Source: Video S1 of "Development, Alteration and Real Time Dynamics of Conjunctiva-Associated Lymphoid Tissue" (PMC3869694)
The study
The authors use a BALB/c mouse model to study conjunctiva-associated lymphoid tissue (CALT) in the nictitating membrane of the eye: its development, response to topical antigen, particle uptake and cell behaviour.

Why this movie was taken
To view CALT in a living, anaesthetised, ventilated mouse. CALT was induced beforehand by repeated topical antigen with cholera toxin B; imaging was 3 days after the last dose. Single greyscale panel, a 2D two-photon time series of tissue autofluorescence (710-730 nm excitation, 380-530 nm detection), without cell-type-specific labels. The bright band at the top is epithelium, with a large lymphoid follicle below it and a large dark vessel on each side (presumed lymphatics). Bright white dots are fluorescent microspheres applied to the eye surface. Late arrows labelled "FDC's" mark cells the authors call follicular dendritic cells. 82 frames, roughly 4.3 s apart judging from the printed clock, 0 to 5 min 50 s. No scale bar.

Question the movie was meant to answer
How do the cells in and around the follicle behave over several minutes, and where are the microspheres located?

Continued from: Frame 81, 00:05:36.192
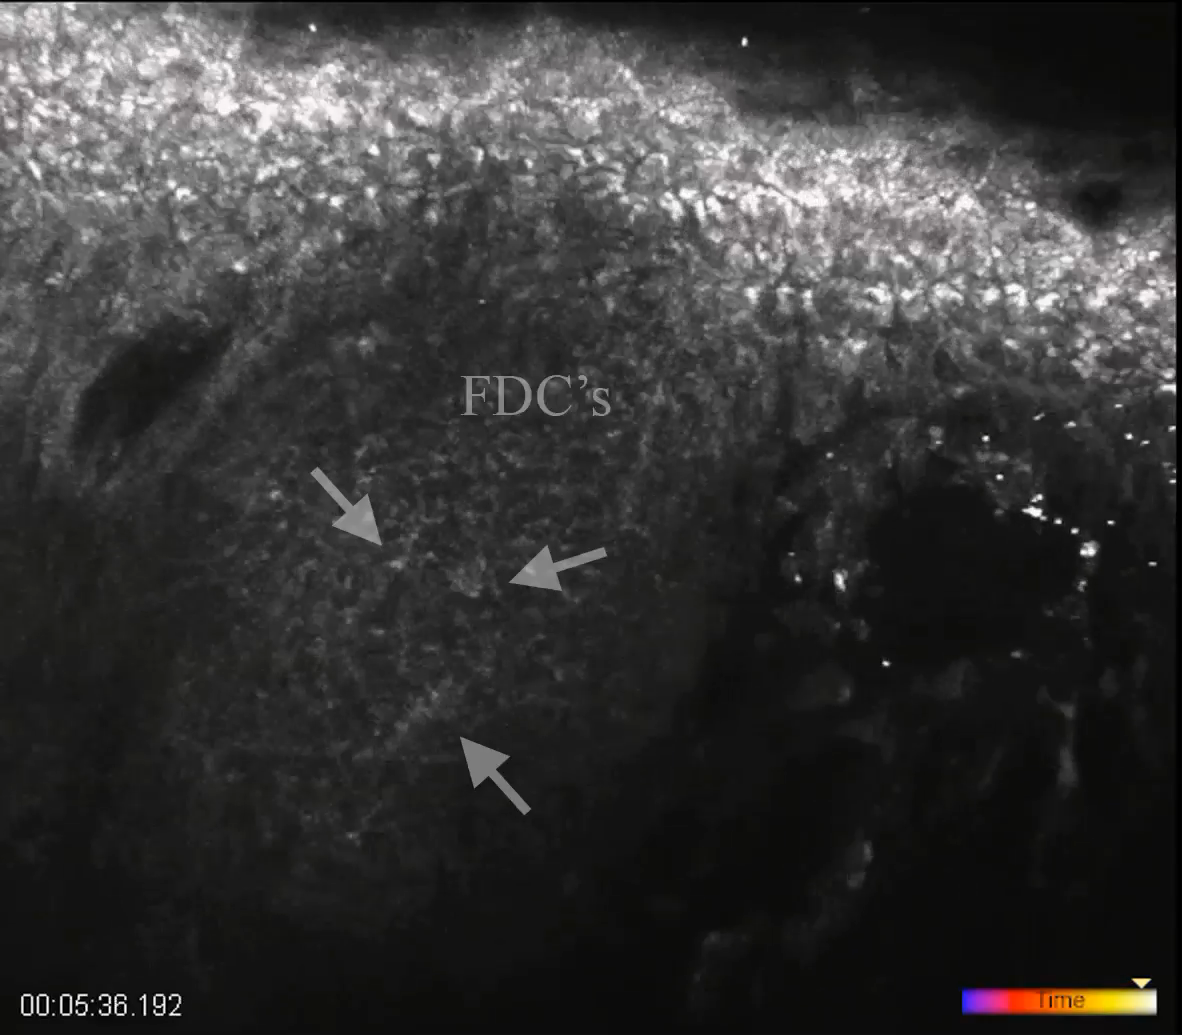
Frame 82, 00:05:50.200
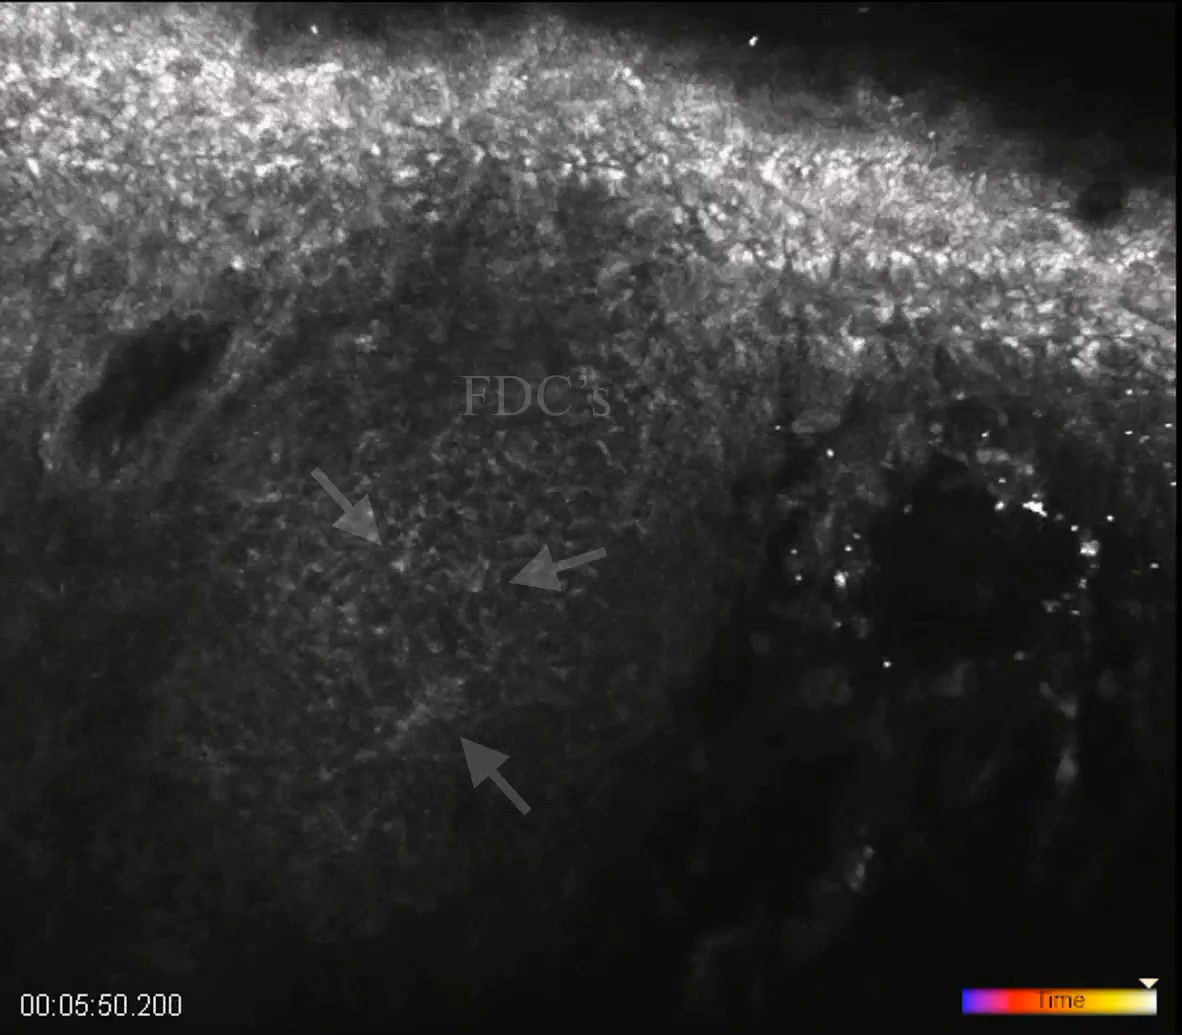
The larger presumed lymphatic still holds its microspheres, and individual ones can now be matched across 14 seconds. Spheres on both rims shift back together by a small amount, as tissue would, and change brightness in place; one on the near rim brightens without moving relative to its neighbours. The sphere in the dark lumen, lost from view at 5:36, returns at almost the same site, so it had left focus and was not swept away. Retained spheres crossing the focal plane would do all this, whereas lymph flow or crawling carriers should displace them separately. One sphere at the eye surface does move sideways on its own; it may sit loosely in tears or mucus. The spot between epithelium and follicle vanishes, removing support for transport there.

The low row of bright epithelial cells dims as a band nearer the surface stands out, and a pale oval body appears beneath, probably a small vessel or large cell entering focus.

In the follicle, the low marked strand persists while the right-hand marked cell loses its compact outline, consistent with partly out-of-focus stroma. The grain around them keeps turning over, which fits crawling lymphocytes, but single cells are still hard to follow by eye.

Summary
Conjunctiva-associated lymphoid tissue places a lymphoid follicle beneath antigen-exposed epithelium, beside vessels that are presumably lymphatic. In comparable follicles, B cells crawl through a stationary stromal network and test antigen displayed on follicular dendritic cells. Over about six minutes, replayed with added labels, this tissue kept its architecture. The two central cells marked as follicular dendritic cells recurred at nearly the same sites from 0:00 to 5:50, and the low marked strand sharpened from about 2:27.

Microspheres had entered the tissue before filming. Clusters around the larger presumed lymphatic largely stayed put. A lone sphere in the smaller one held its place, bright until 4:40 and then as a faint trace to the end.

Many other changes reflect tissue moving through the focal plane. From 4:54 to 5:08, epithelium, follicle and microspheres changed together; smaller shifts occurred throughout. The follicular grain is different: it lost its pattern within tens of seconds while epithelium and vessel edge kept most of theirs, even between moments when the epithelium matched equally well. Cells in the follicle were therefore probably moving. No metabolic shift, particle transport or lymph flow was established.

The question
The movie answers partly. It locates the microspheres fairly well: at the eye surface, beneath epithelium and chiefly around the larger presumed lymphatic (0:00, 0:35, 5:08, 5:50), with one in the smaller vessel at 0:00 and 0:35. None is clear among the marked cells. It cannot show whether spheres are free, inside cells or stuck to vessel walls, nor how they entered.

The follicle shows two cell behaviours. The marked cells are effectively stationary (0:00, 0:35, 5:08, 5:50), fitting follicular dendritic cells, although resting macrophages or other stroma remain possible. Around them the grain turns over, fitting crawling lymphocytes. The authors' companion Video S3, made from this series, traces about twenty motile cells around three fixed bright ones; its traced paths are mostly short and turning. Single cells are hard to follow by eye here, the scale bar in that video carries no length, and a single plane hides vertical movement, so speed and cell type stay open.

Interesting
1. Microspheres cluster around one presumed lymphatic but are rare around the other. Entry or capture may be local, perhaps by phagocytes. The asymmetry in this plane is fairly certain; its cause is not. Volume imaging with LYVE-1 and macrophage labels, at several times after dosing, could test this.

2. Two spheres that look isolated in dark lumens never left their sites. The one in the smaller vessel stayed beside the wall throughout, and one in the larger vessel was dim at 0:00, clear at 3:23, lost by 5:36 and back by 5:50. This suggests adhesion, cellular capture or almost still lymph. Confidence is moderate for retention, low for its cause. Injecting a fluorescent tracer while imaging vessel and sphere in depth would separate slow lymph from attachment.

3. The bright epithelium looks thinner above the follicle than beside the larger vessel (0:00, 0:35), where many spheres lie. It could be specialised follicle-associated epithelium, perhaps infiltrated by lymphocytes, with spheres entering or collecting elsewhere. Mouse CALT is described with a lymphoepithelium containing M cells (PMC7589149). Confidence is low, since an oblique section could mimic this. Perpendicular sections stained for epithelial, M-cell and lymphocyte markers, plus early uptake imaging, could test it.

